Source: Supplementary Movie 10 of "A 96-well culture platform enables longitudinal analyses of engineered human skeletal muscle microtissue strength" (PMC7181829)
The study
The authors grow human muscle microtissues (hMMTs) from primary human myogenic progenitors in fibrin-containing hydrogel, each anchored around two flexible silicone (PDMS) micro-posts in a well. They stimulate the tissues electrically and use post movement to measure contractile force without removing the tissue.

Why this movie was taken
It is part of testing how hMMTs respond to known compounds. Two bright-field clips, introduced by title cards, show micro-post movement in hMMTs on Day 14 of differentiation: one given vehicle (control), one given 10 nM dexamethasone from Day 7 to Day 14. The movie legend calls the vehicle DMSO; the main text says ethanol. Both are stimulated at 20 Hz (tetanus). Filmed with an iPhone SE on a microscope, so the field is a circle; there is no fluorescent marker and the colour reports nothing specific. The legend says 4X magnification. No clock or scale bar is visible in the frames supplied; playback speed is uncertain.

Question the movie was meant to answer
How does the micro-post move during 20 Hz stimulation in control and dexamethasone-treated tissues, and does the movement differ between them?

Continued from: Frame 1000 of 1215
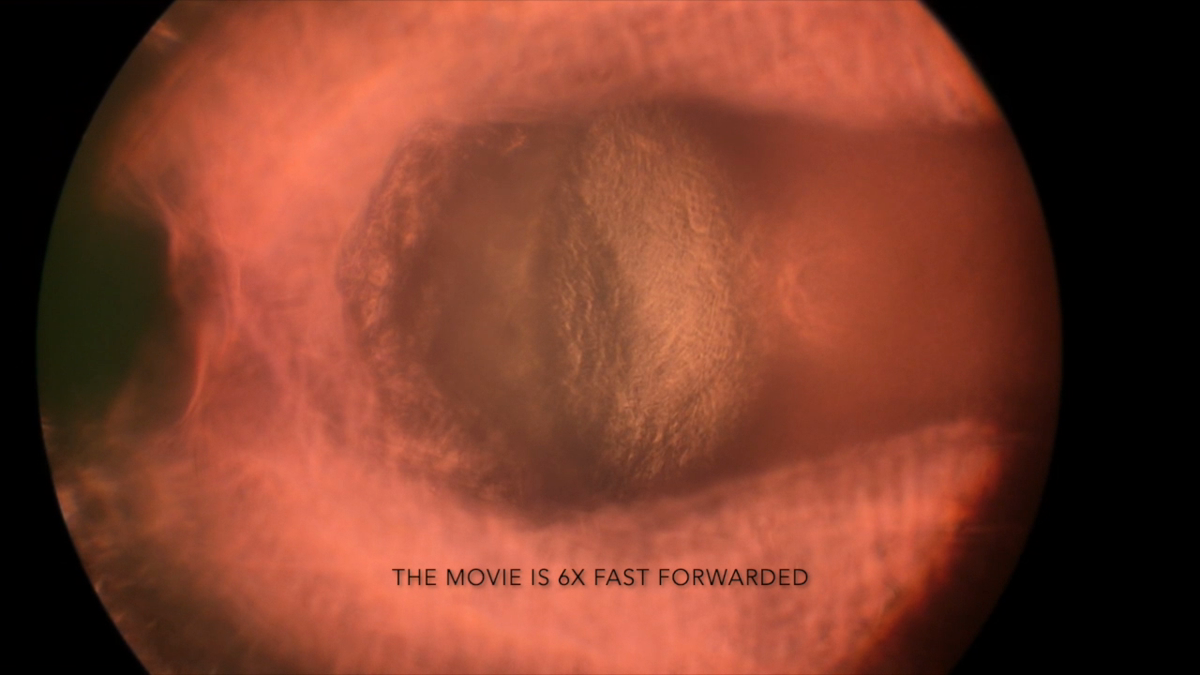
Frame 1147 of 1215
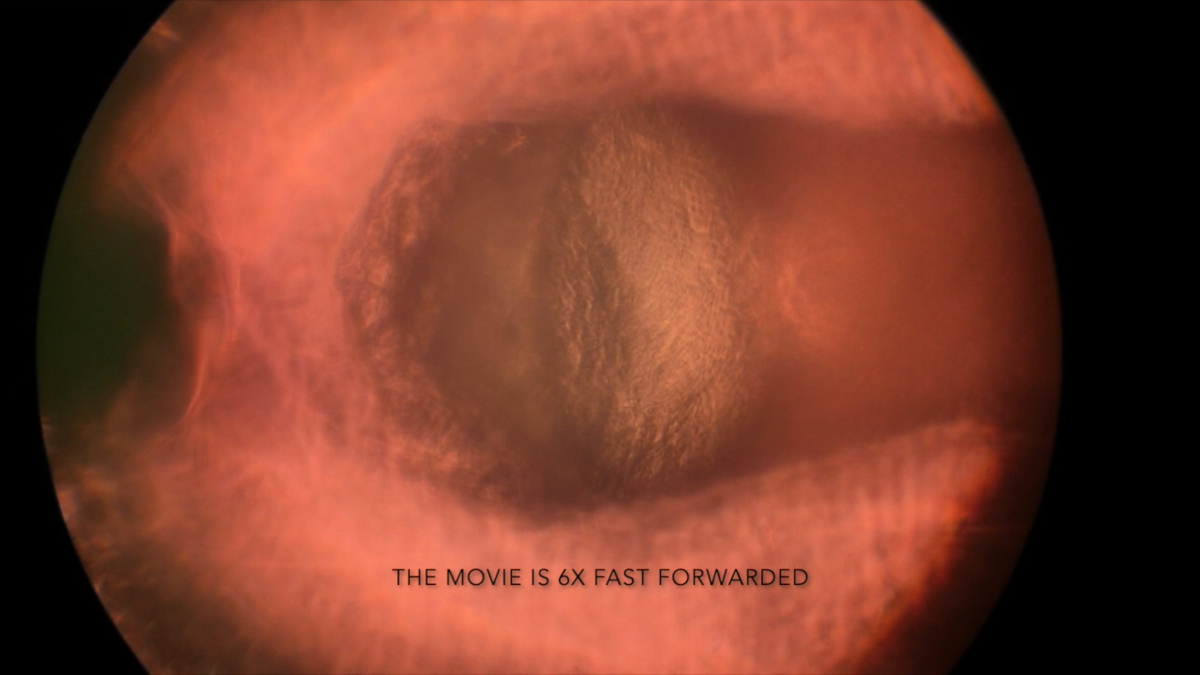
The dexamethasone-treated muscle contracts twice more, from about frame 1015 to 1036 and from about 1075 to 1096, again as small held pulls that carry the post away from the notch by a little under 1% of its width. Between bouts the post comes back almost exactly to rest. The same sequence of abrupt onset, slow rise, release and recoil repeats, spaced about 60 frames apart, so the myotubes are following imposed trains and recovering between them.

Travel slips to about nine tenths of the first bout's. That fractional decline is close to the control's at the same stage, so there is no sign that the treated tissue tires faster, and no clear sign that it resists fatigue better. The deficit was present from the first bout, which points to a lower starting capacity to pull, or to poorer transmission of that pull, rather than to failure during stimulation. The fuller return than in the control could simply follow from the smaller stretch placed on the gel and attachment.

The steady force-bearing attachment argues against slippage as the reason for the low travel. Whether the cause lies in myotube size, sarcomere content, excitation or matrix stiffness cannot be told from post position.

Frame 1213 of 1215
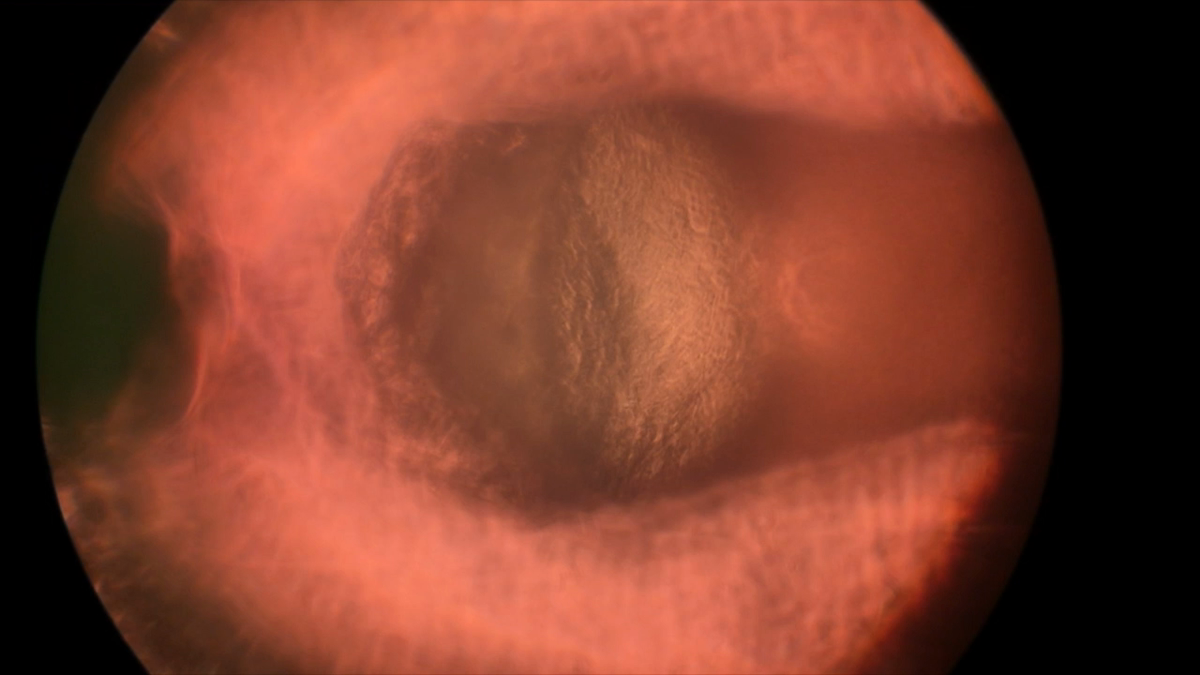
The dexamethasone-treated muscle finishes its clip with a fifth small contraction. The post is pulled away from the notch from about frame 1150, held with a slight upward creep until about 1174, then recoils to within a few percent of the excursion from rest and stays there. Travel is about 0.8% of post width, roughly a sixth less than in this tissue's first bout, so some force or transmission is lost over five trains here as in the control.

The treated tissue thus completes the same number of bouts as the control, but each moves the post only about a quarter as far. The preserved onset, hold and recoil suggest that the excitation–contraction cycle still runs and that less pull reaches the post. Loss of contractile protein through glucocorticoid-driven MuRF1 and atrogin-1 is a reasonable guess: in other engineered muscle, a far higher dose, 100 µM for a day, lowered force, raised both genes and reduced the number of striated myotubes (PMC5590463). This movie cannot test that cause.

One tissue per condition, unknown seating height and no stimulus marker still limit the claim, but weaker post movement in this treated tissue is clear.

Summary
Each tissue is a human muscle of fused myotubes in remodelled gel, anchored to silicone posts. From other work, electrical pulses release calcium from the sarcoplasmic reticulum, myosin pulls on actin and the posts bend; as SERCA clears calcium, cross-bridges detach and the posts recoil.

Frames 43–358 are title cards. The vehicle-treated muscle (361–730) is still until about frame 403, then makes five sustained contractions (onsets near 403, 469, 537, 603 and 672). Each moves the post away from the dark outer notch, probably inward, creeps upward while held, then recoils. Travel falls from about 4.8% to 3.7% of post width across the bouts, and the post ends slightly short of full return.

After another card (736–850), the dexamethasone-treated muscle (853–1213) is also still at first and then makes five sustained contractions (onsets near 893, 954, 1016, 1076 and 1151), of only about 1.0% falling to 0.8% of post width. Its recoil is at least as quick as the control's and nearly complete. Regular held bouts after a quiet start fit imposed 20 Hz trains, although no stimulus marker is shown. The clips are marked 6x speed and no clock is visible, so timings are frame numbers.

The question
Answered for these two tissues. During each bout the post swings inward, is held with a slow rise, and recoils, in both conditions. The movement differs in size: the dexamethasone-treated tissue moves its post about a quarter as far as the control, from the first bout onward, while the number of bouts, their shape and their fractional decline (about a sixth against about a fifth to a quarter) are similar. This agrees with the legend's statement that dexamethasone reduces force.

It does not show the cause, or that the ratio is typical. Seating height on the post is unknown, and the control tissue in the paper's cerivastatin movie moved its post clearly further than this control at a similar apparent post size. Smaller or fewer myotubes, less contractile protein, weaker excitation or stiffer matrix would look alike. Several tissues per condition, with seating height, myotube size and calcium measured, are needed.

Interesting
1. The dark band leading inward from the dexamethasone-treated post widens very slightly at each contraction (for example 892–913), its borders moving apart by about 0.3% of post width. Muscle thickening as it shortens at constant volume would do this, but shadow from the tilting post could too. My confidence is low. Focusing on the band during stimulation, with labelled myotubes, would test it.

2. Fine fibres beside the notch, on the outer side of the post (730, 1213), look stretched taut, yet they stay still while the post moves in both tissues, as do the rippled bright zones flanking it. They are probably cells or gel on the well wall and floor, outside the load path. I am confident of their stillness, less of their identity. Staining for sarcomeric α-actinin and collagen would help.

3. The control post keeps an offset of close to a tenth of its first excursion by the end (730), whereas the treated post returns to within a few percent (1213). Residual tension, or gel creep scaling with load, could explain this. Calcium imaging with post tracking, and passive stretches of matched size, would separate them.

